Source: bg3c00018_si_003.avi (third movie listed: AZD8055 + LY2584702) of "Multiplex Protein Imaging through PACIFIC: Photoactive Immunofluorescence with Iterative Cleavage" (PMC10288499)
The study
The authors develop a multiplex immunofluorescence method with photocleavable dyes and combine it with live-cell tracking of cultured human glioblastoma U87 cells, to relate signalling proteins to cell motility.

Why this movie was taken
It is one of a set comparing untreated cells with cells given inhibitors, singly or combined. Here, cells should be in AZD8055 (called an AKT inhibitor in the paper) plus LY2584702 (a p70S6K inhibitor); doses are not given. Cells in a 35 mm dish were filmed in an incubator with an EzScope 101 system for 16 h, one frame every 2 min. No fluorescent label is described; cells appear bright on black. Movement was tracked with TrackMate in Fiji: circles appear to mark tracked cells and coloured lines their paths, already drawn in the first frame. The colour code is not explained. Single panel; no clock or scale bar.

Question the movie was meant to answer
How do U87 cells move over 16 h in this drug combination, and how confined are their paths?

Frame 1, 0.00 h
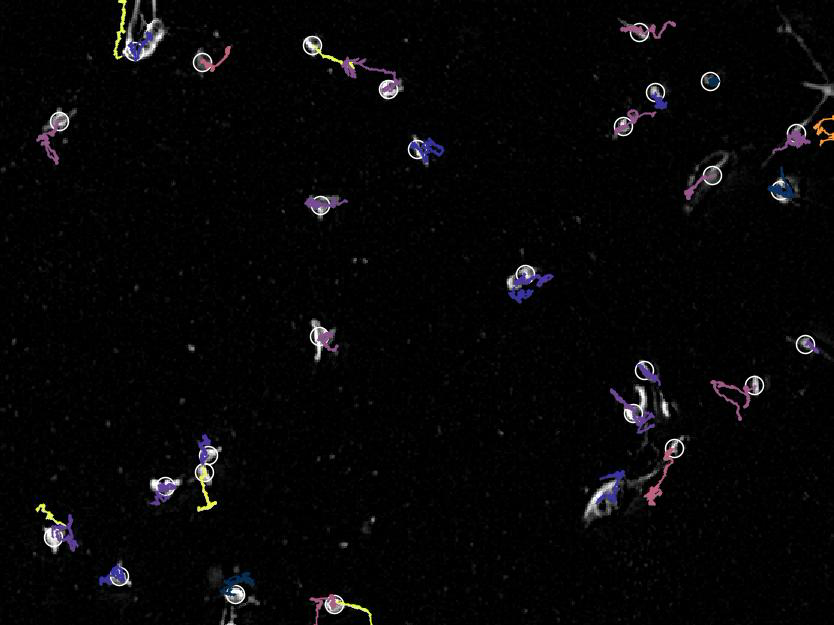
These are U87 glioblastoma cells, sparse enough that most must crawl as individuals. Such cells normally move by pushing out an actin-driven front, gripping the dish through integrins and pulling in the rear with myosin. AKT and p70S6K link growth-factor signalling to this machinery as well as to growth and protein synthesis. AZD8055, called an AKT inhibitor here, is known from other work to block mTOR kinase: in U87MG cells it lowered both S6 and AKT phosphorylation and impaired migration [PMC10148843]. LY2584702 inhibits p70S6K directly. The experiment asks whether cells under this double block still travel or only shuffle in place.

At the start the population is mixed. Many cells show only as small, compact bodies, while a few are spread or polarised, including a spindle-shaped cell at lower right and a cell with long, thin processes at upper right. Compact cells may be weakly spread, but thin lamellae could be lost in the dark background. Two bodies touch at lower left, either neighbours or recent daughters.

The pre-drawn paths probably preview the run: most are tangled near their cell, suggesting movement without lasting direction, while a few extend farther. Without an untreated comparison or known dosing time, this confinement can't yet be credited to the drugs.

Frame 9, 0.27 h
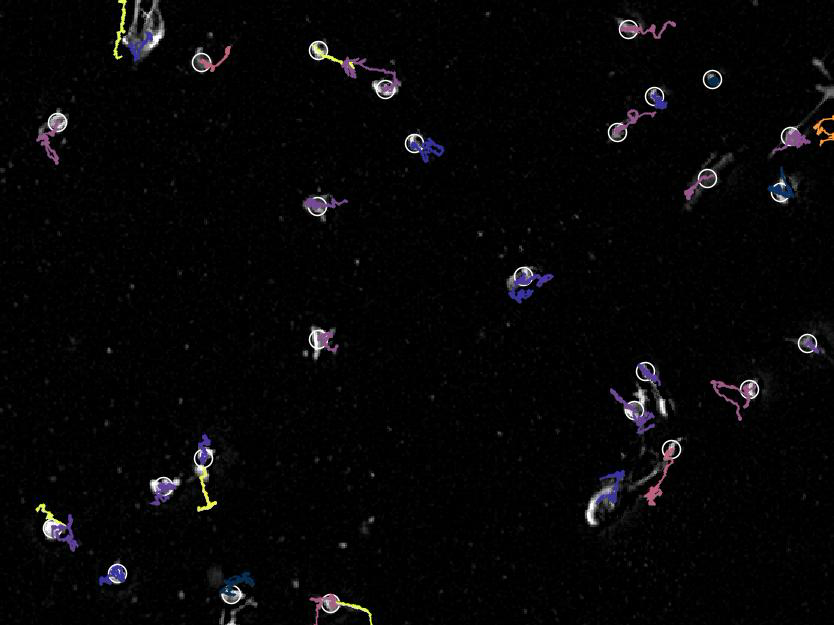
Over these 16 minutes the cells rework their edges more than they travel. Most bodies shift by less than their own width; the clearest drifts are the cell nearest the top edge at upper right and one of the compact cells below it. Polarised cells change more in outline. The spindle-shaped cell at lower right blunts its pointed lower end, mostly in the last few minutes, and the cell at the right edge pulls in its long upper process: a knot near the tip slides toward the cell for about four minutes, and by 0.10 h only a short, bright stub is left. Adhesions at the tip probably failed, so actomyosin reeled the arm in; a change in focus would not move the tip inward like this.

The small cell left of centre keeps its lower extension at nearly the same length throughout, so that arm stays attached even as its neighbours rework theirs.

The touching pair at lower left stays together; the lower body loses its circle but remains visible, so this is a tracking gap, not death or fusion. Protrusive and contractile activity therefore persists, though these minutes cannot reveal a drug effect.

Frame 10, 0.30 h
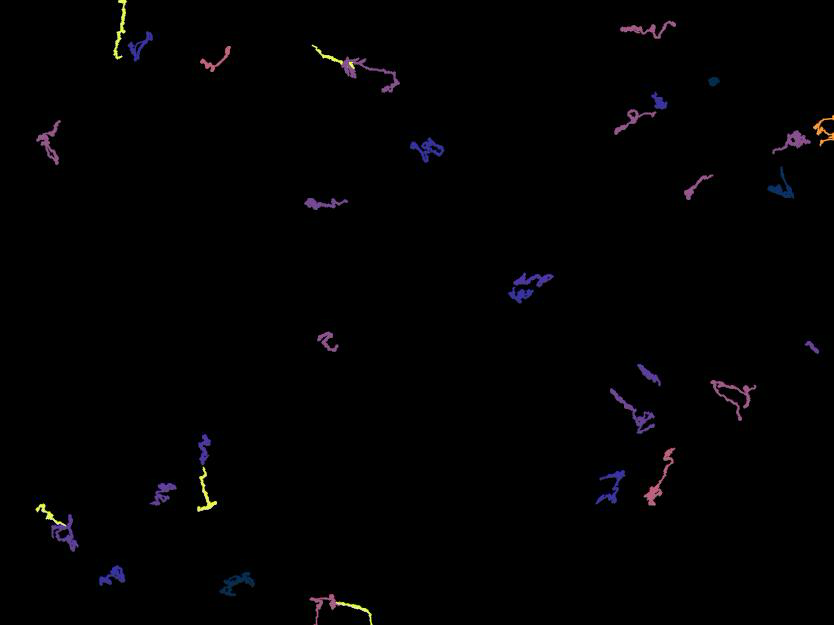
Nothing can be said about the cells over these two minutes, because the image itself is missing. Every U87 body vanishes at once, along with the background specks, and no circles remain. Death or detachment would not clear a whole field in step, so this is most likely a blank exposure.

The uncovered paths still show how the cells probably behave over the full run. Many combine dense knots with short, straighter stretches, as expected when a cell dwells while competing protrusions pull it about, then briefly polarises and crawls. The cell last seen above the curved cell at lower right sat at one end of a path that runs down to a knot, so it probably travels and then stalls. Two cells near the top, left of centre, began at opposite outer ends of paths that meet, so they may converge, though perhaps not simultaneously. Short-lived polarity fits weakened AKT–S6K signalling, but untreated cells can also wander this way.

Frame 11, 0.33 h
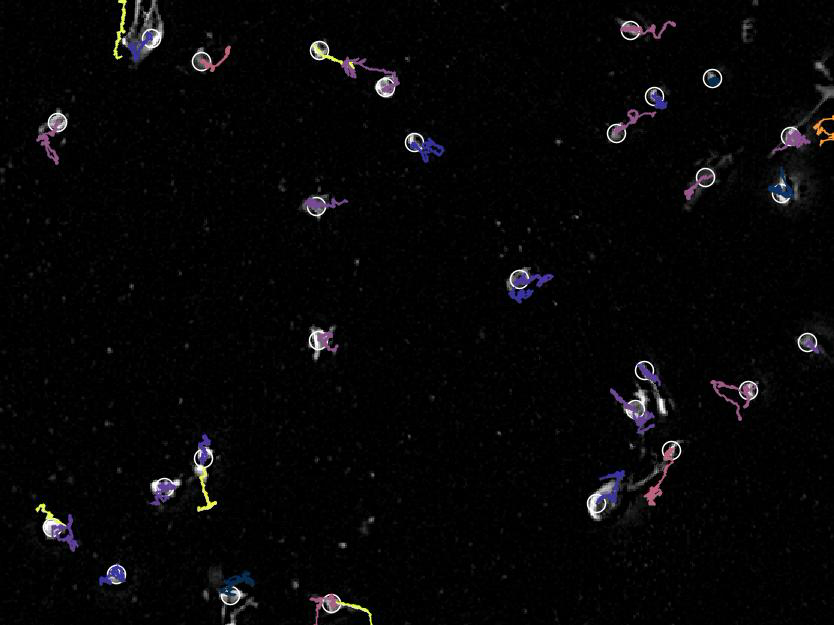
The U87 cells are still attached and in place, so the blank was an imaging gap rather than a cellular event. The return of the whole field in step rules out mass detachment, but the missing image leaves these two minutes of movement unmeasured.

Adhesion and polarity clearly persist. The curved cell at lower right has a bulky body and a thin process reaching toward its neighbour; whether they touch is unclear. That neighbour is still at the upper end of its path, and the two cells near the top remain at the outer ends of theirs, so neither predicted journey has really begun. The lower-left pair is still together, its lower body uncircled.

At the right edge, the cell still shows only the short, forked stub it had before the blank. The long upper process has not come back, so its earlier shortening was a real retraction rather than a loss of view. The thin arm joining it to the circled body below remains, so this cell let go at one site while keeping hold elsewhere. No drug effect can be read from this interval.

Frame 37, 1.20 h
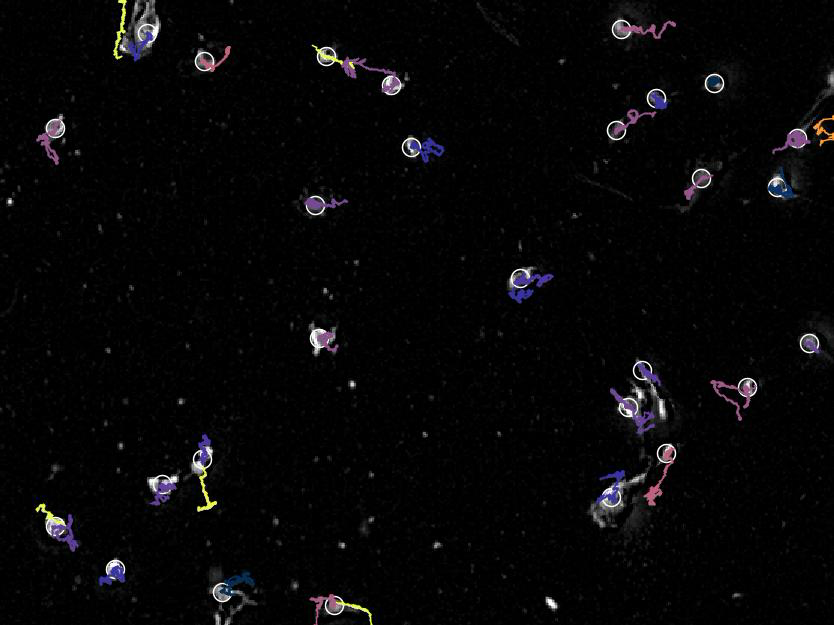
Over these 52 minutes the cells reorganise their shape while travelling little; most bodies still shift by less than their own width, so confinement is now visible in the movement itself, not only in the pre-drawn paths.

The curved cell at lower right changes most. Its compact body gradually becomes flatter and broader, and its tracked centre shifts toward the thin process. That process persists for most of the interval, then shortens late, leaving a blunt tip short of the neighbour. Probably adhesions at the tip released and actomyosin drew it in while the body spread, though thinning could hide its far end. The neighbour has barely started down its path.

Of the two cells near the top, only the left one advances toward the meeting point; the other drifts slightly outward, so they are not yet converging. The cell left of centre shortens its lower extension only modestly, by about a third, so it is withdrawing slowly rather than letting go. At the right edge the forked stub keeps shrinking toward the field edge, continuing its earlier retraction. The lower-left pair stays together. Weakened AKT–S6K signalling could contribute, but nothing here isolates it.

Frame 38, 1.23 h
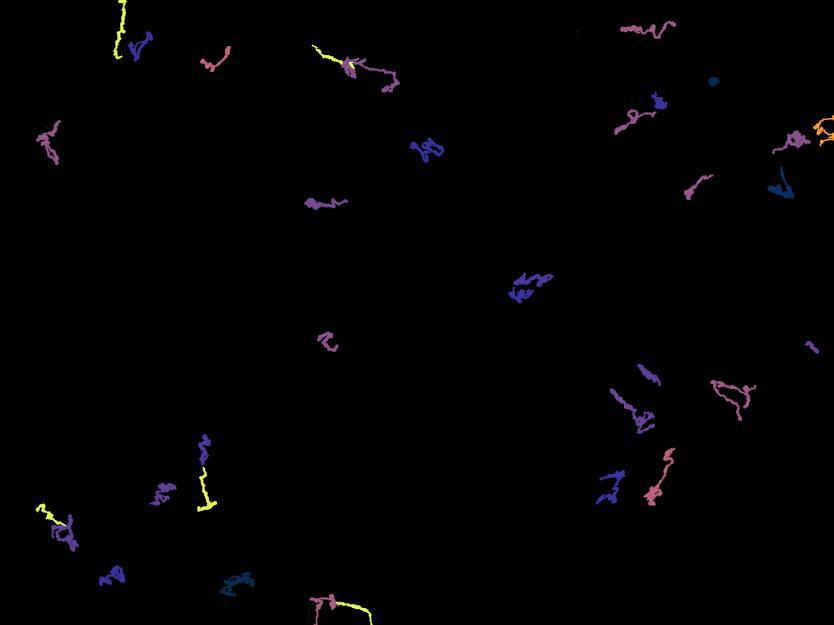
The cells' behaviour over these two minutes is unrecorded: the U87 bodies disappear together with the background specks, as in the earlier blank, so this is almost certainly another lost exposure rather than death or detachment. Whether the curved cell at lower right kept withdrawing its process cannot be judged.

With the bodies gone, that cell's path can be compared with its size just before the gap. The path is hooked and spans only about the length of the spread cell, so much of its tracked motion could be the body shifting within an anchored outline, probably by actomyosin contraction, rather than true crawling. The cell to its upper right has a wider path that bends back on itself, suggesting real travel with little net gain. Confinement may therefore have two sources, weak translocation and poor directional persistence, and neither can yet be assigned to the inhibitors.

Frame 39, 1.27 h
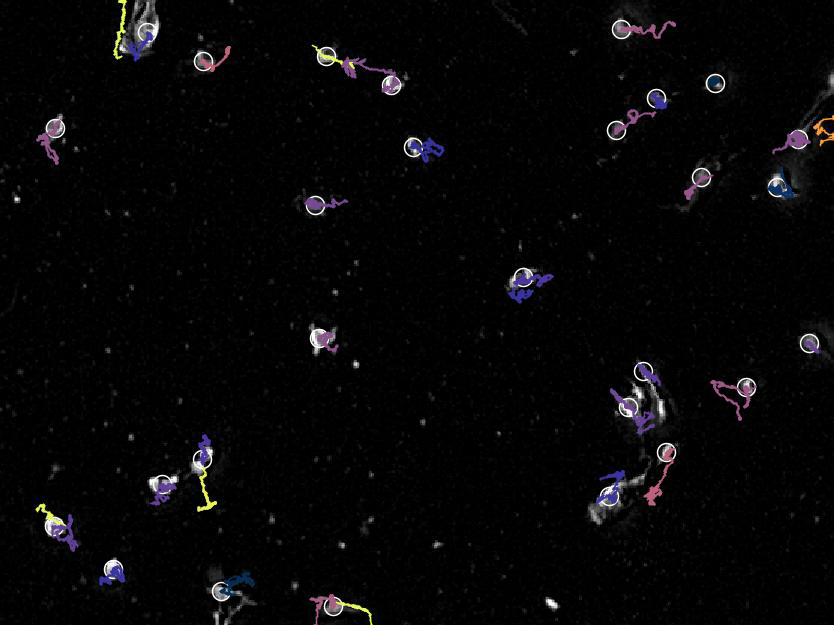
The U87 cells are again visible, attached and close to where they were before the blank, so the loss of signal was an imaging gap and no cells died or detached. With one exposure missing, the exact movement across it is unknown, but no cell has made a large jump.

The curved cell at lower right still has a flattened body and an arm toward its neighbour, and a faint, thin strand now continues upward from the arm's tip. That weakens my earlier reading of late withdrawal: the far end had probably thinned or dropped out of view at least in part, although quick regrowth can't be excluded. A thin tether of this kind would still rest on actin and adhesions, and could hold the cell in place while its body shifts.

The neighbour remains at the upper end of its path, and the two cells near the top are still well apart. Polarised shape therefore continues without much travel, and no drug effect can be isolated.

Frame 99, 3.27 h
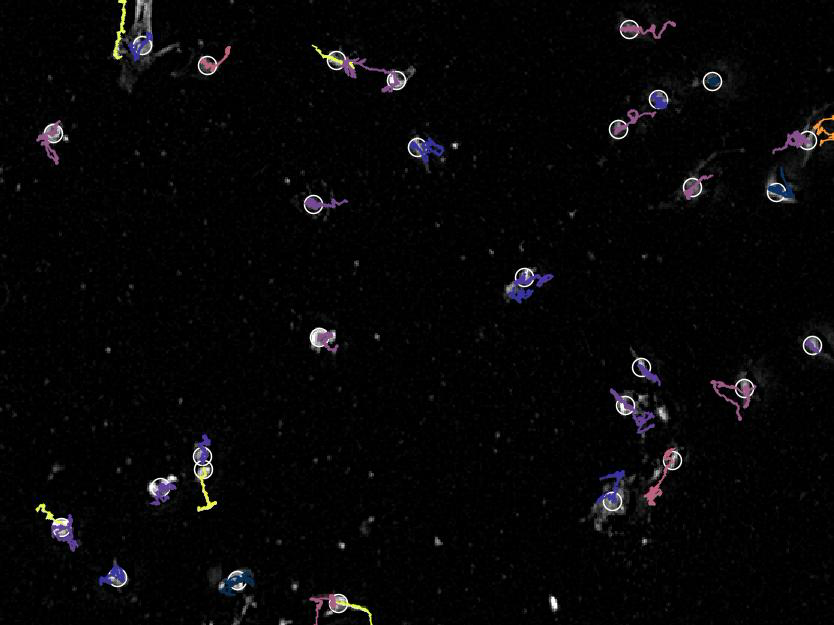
The U87 cells spend these two hours spreading and redirecting processes, with only modest travel. The curved cell at lower right gradually becomes broader and mottled, and its arm breaks into faint patches while its tracked centre barely moves. Compact cells elsewhere stay bright, so general dimming is unlikely; probably the cell is flattening, though local focus could contribute.

The clearest coordinated movement is in the elongated cell at upper right. Its body shifts along its own axis while a long, thin process comes to extend behind it, as expected if the front pulls forward while rear adhesions release slowly. The cell at the top edge, left, moves inward and displays a broad front and a side arm by the end, suggesting competing protrusions.

Of the two cells near the top, only the left one advances; the right stays near its outer end. At lower left a second circle returns late beside the first, consistent with resumed tracking, and no division is seen. Protrusion thus persists under the reported double inhibition; whether travel is reduced needs untreated cells.

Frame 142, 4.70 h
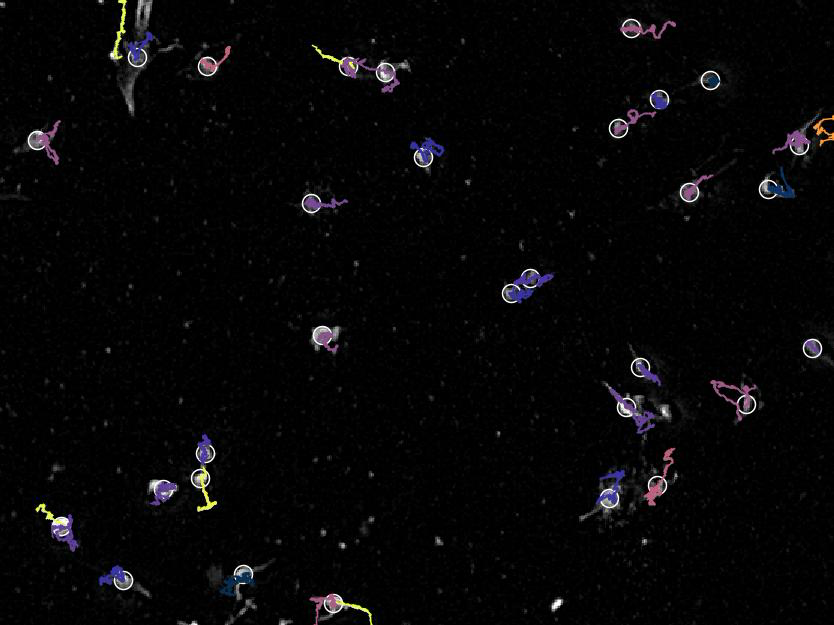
Several cells now turn protrusion into modest travel. The curved cell's neighbour at lower right finally moves down its path, fastest late on, covering about 1.6 circle widths. The two cells near the top both move inward and close nearly half the gap, so their convergence, absent earlier, has begun. The cell near the left edge shifts outward by nearly a circle width. At lower left, the tracked pair pulls apart, mostly by 4.00 h, and then holds its spacing; their adhesion was probably weak.

Not all protrusion leads to travel. The curved cell pushes out a thin process on its far side from the neighbour; it lengthens until about 4.00–4.23 h, then shortens while the tracked centre barely moves, probably because opposing adhesions hold the body. The cell at the top left edge instead extends a tapering front and its centre follows.

The central cell gains a second circle, but no rounding or cleavage is visible; one elongated body counted twice, or two abutting cells, fits better than division. Actin protrusion and traction thus remain possible under the reported inhibitors, though any slowing needs controls.

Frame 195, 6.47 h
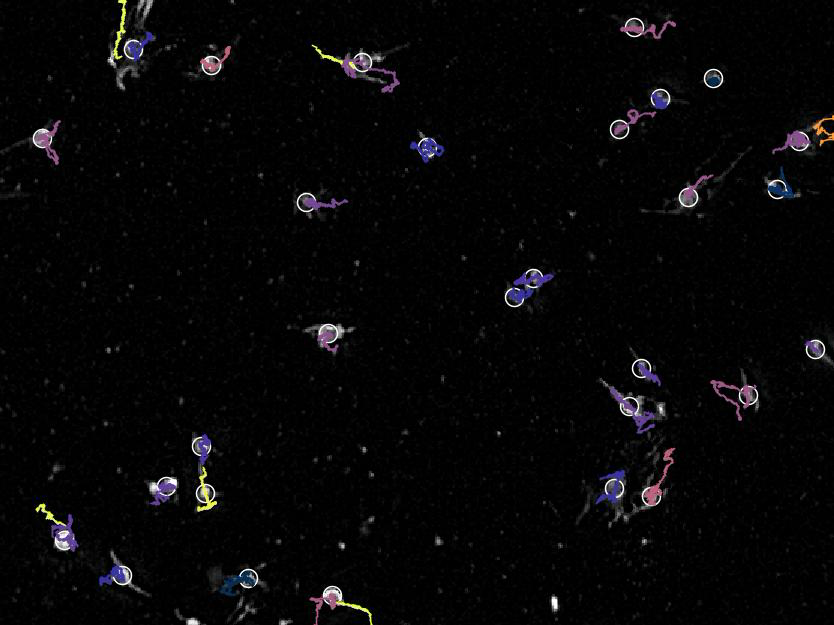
The cells are stretching along opposed directions more than they travel, as expected when competing fronts balance. The elongated cell at upper right regrows a long process at one end and extends another on the opposite side, while the cell left of centre gradually puts out two opposing arms; neither body moves far. At the top left edge, the tapering front lengthens briefly to 5.00 h, then draws back and frays, and the cell's centre retreats, so that advance was short-lived. Adhesions probably failed under actomyosin tension.

Some travel continues. The curved cell's neighbour at lower right slows into its path's knot after about 5.3 h, supporting the earlier travel-then-stall prediction. Of the two cells near the top, the right one does most of the closing until they overlap; only one circle remains, more likely a tracker merging neighbours than cell fusion. Two cells at lower left roughly double their spacing, mainly because the lower one moves away. Force generation persists under the reported inhibitors, with little lasting direction.

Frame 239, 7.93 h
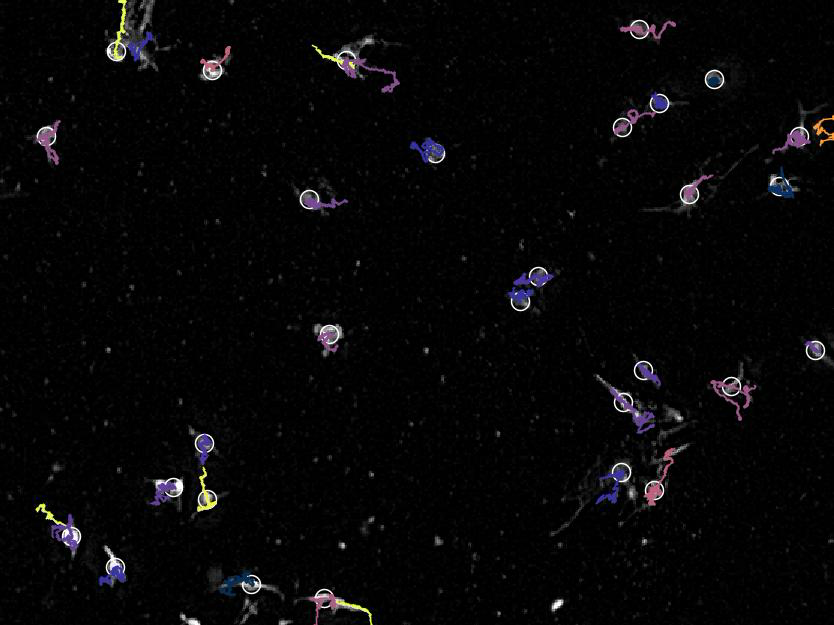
Cells keep pulling against their own adhesions, and only some convert that tension into travel. The curved cell at lower right sends a thin process away from its neighbour, clearly longer by about 7.2 h, while its body shifts the opposite way. The cell is being stretched, probably because adhesions along the process hold while the body pulls forward; the neighbour stays in its path's knot. The cell to their upper right travels along its path by about a circle width, then nearly stops after about 7.4 h.

Release produces two outcomes. The cell left of centre withdraws both opposing arms and becomes compact without going anywhere. One lower-left cell loses its lower process by about 7.2 h and its body shifts the other way, consistent with rear detachment and contraction.

At the top left edge, the withdrawn front splits into two short arms by about 7.0 h. A second bright body beside the first circle is tracked from about 6.8 h, brightens, and edges back toward the field boundary; it could be a second cell or another part of the same one. Polarity remains brief under the reported inhibitors, but attribution still needs controls.

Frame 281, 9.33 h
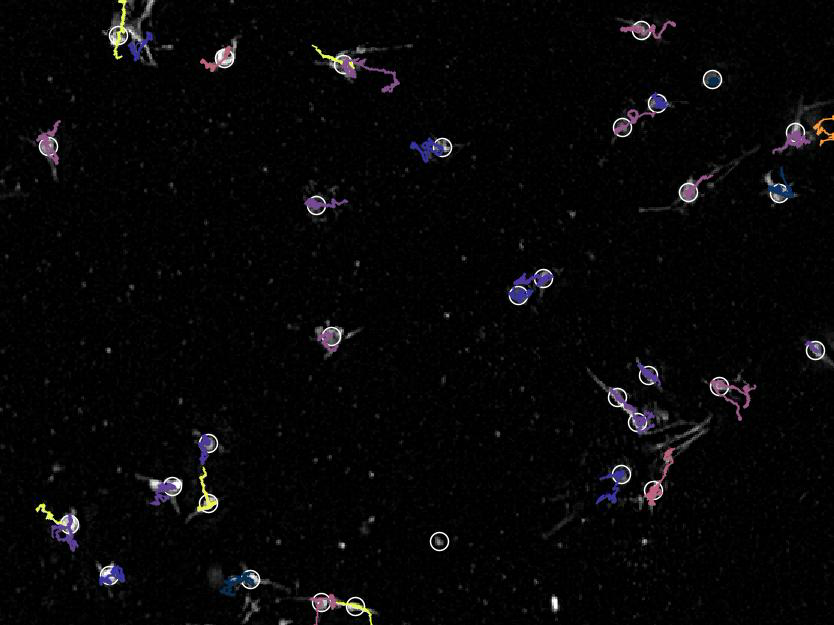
Tension is again resolved in two ways: release lets some bodies move, while balanced anchorage keeps others stretched. The lowest compact cell at lower left shows release most clearly. Its upper process shortens steadily until about 8.6 h and the body shifts the opposite way, ending rounded, as expected when rear adhesions let go and actomyosin contracts. The small compact cell near the top left advances nearly a circle width, mostly after 8.6 h. At the top left edge, the bright body also moves nearly a circle width toward the field boundary, leaving thin processes where the front had been, so that cell now seems to be withdrawing.

The cell left of centre, compact after its last withdrawal, sends out lower, upper and then sideways processes yet hardly moves, so its fronts probably compete. At lower right, long parallel processes extend from between the curved cell and the cells above it, probably actin- and microtubule-supported arms. The curved cell's own arm thins into patches without its centre moving. The cell to the upper right resumes travel, so its stop was a pause. Protrusion machinery still works under the reported inhibitors, but direction rarely lasts.

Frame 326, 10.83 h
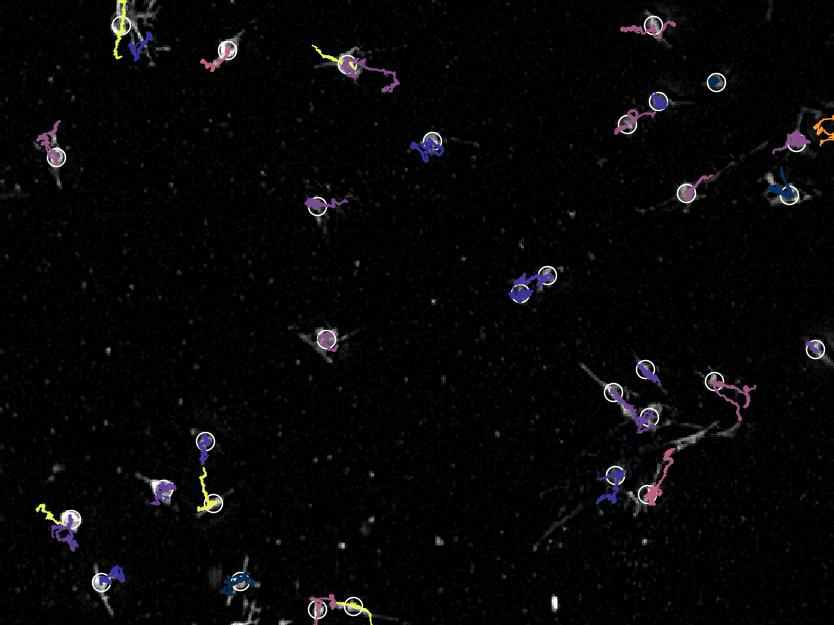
The cells now regrow anchors as often as they release them, so gains in position are small. At lower left, the lowest cell, rounded after its last contraction, elongates again and by the end has a clear process below its body; that rounding was a pause in adhesion, not a loss of viability. Its neighbour near the bottom edge instead loses a side process by about 10.6 h, and its body shifts the other way, back over its own tangle, as expected if that arm detached.

At lower right, the parallel processes above the curved cell gradually draw together into a narrower band while the tip extends outward, probably through actin-driven growth under tension. Just above, the two closely spaced bodies move farther apart late on. The curved cell's far arm is distinct again, so its earlier thinning was probably partly lost contrast. The elongated upper-right cell stays stretched and nearly still. Confinement here thus reflects balanced or reversing traction rather than absent protrusion; the inhibitors' share remains untested.

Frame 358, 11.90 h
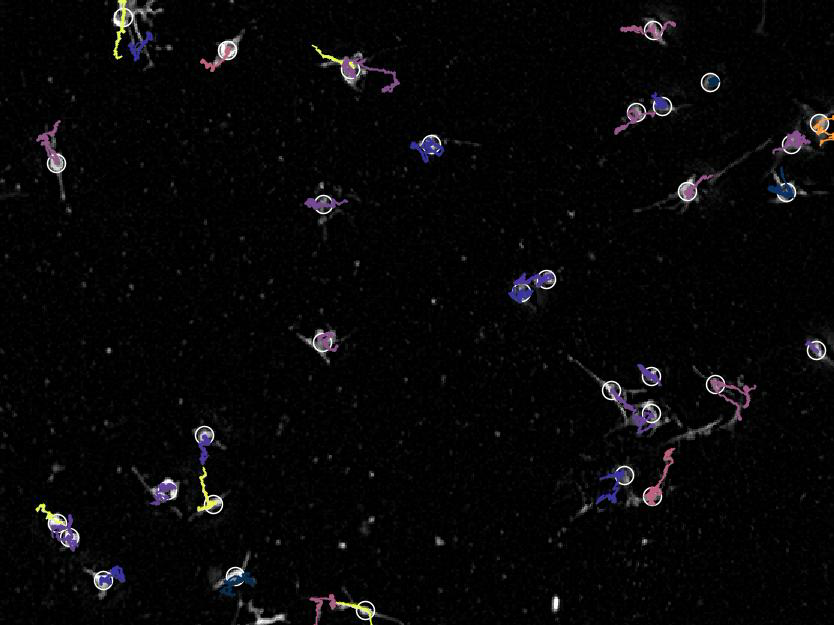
Release and regrowth continue, and the clearest gains in position are again small. At lower right, the curved cell's body drifts about half a circle width away from its long far arm from about 11.0 h, while the arm is still in place; only between about 11.7 and 11.9 h is most of the arm lost from view. The body was therefore already pulling against an anchored rear, and arm release probably came afterwards. The lowest lower-left cell loses its new lower process by about 11.4 h with little displacement, while the cell near the left edge lengthens a process and its body follows slightly. The elongated upper-right cell remains stretched and almost stationary.

At lower left, a bright, compact body elongates from about 11.2 h and is tracked as two adjacent bodies by 11.7 h. Rounding followed by division would fit, but no cleavage furrow is clear, and two overlapping cells separating is equally plausible. One cell enters at the right edge and another leaves at the bottom edge, so some do travel; whether the inhibitors limit this remains untested.

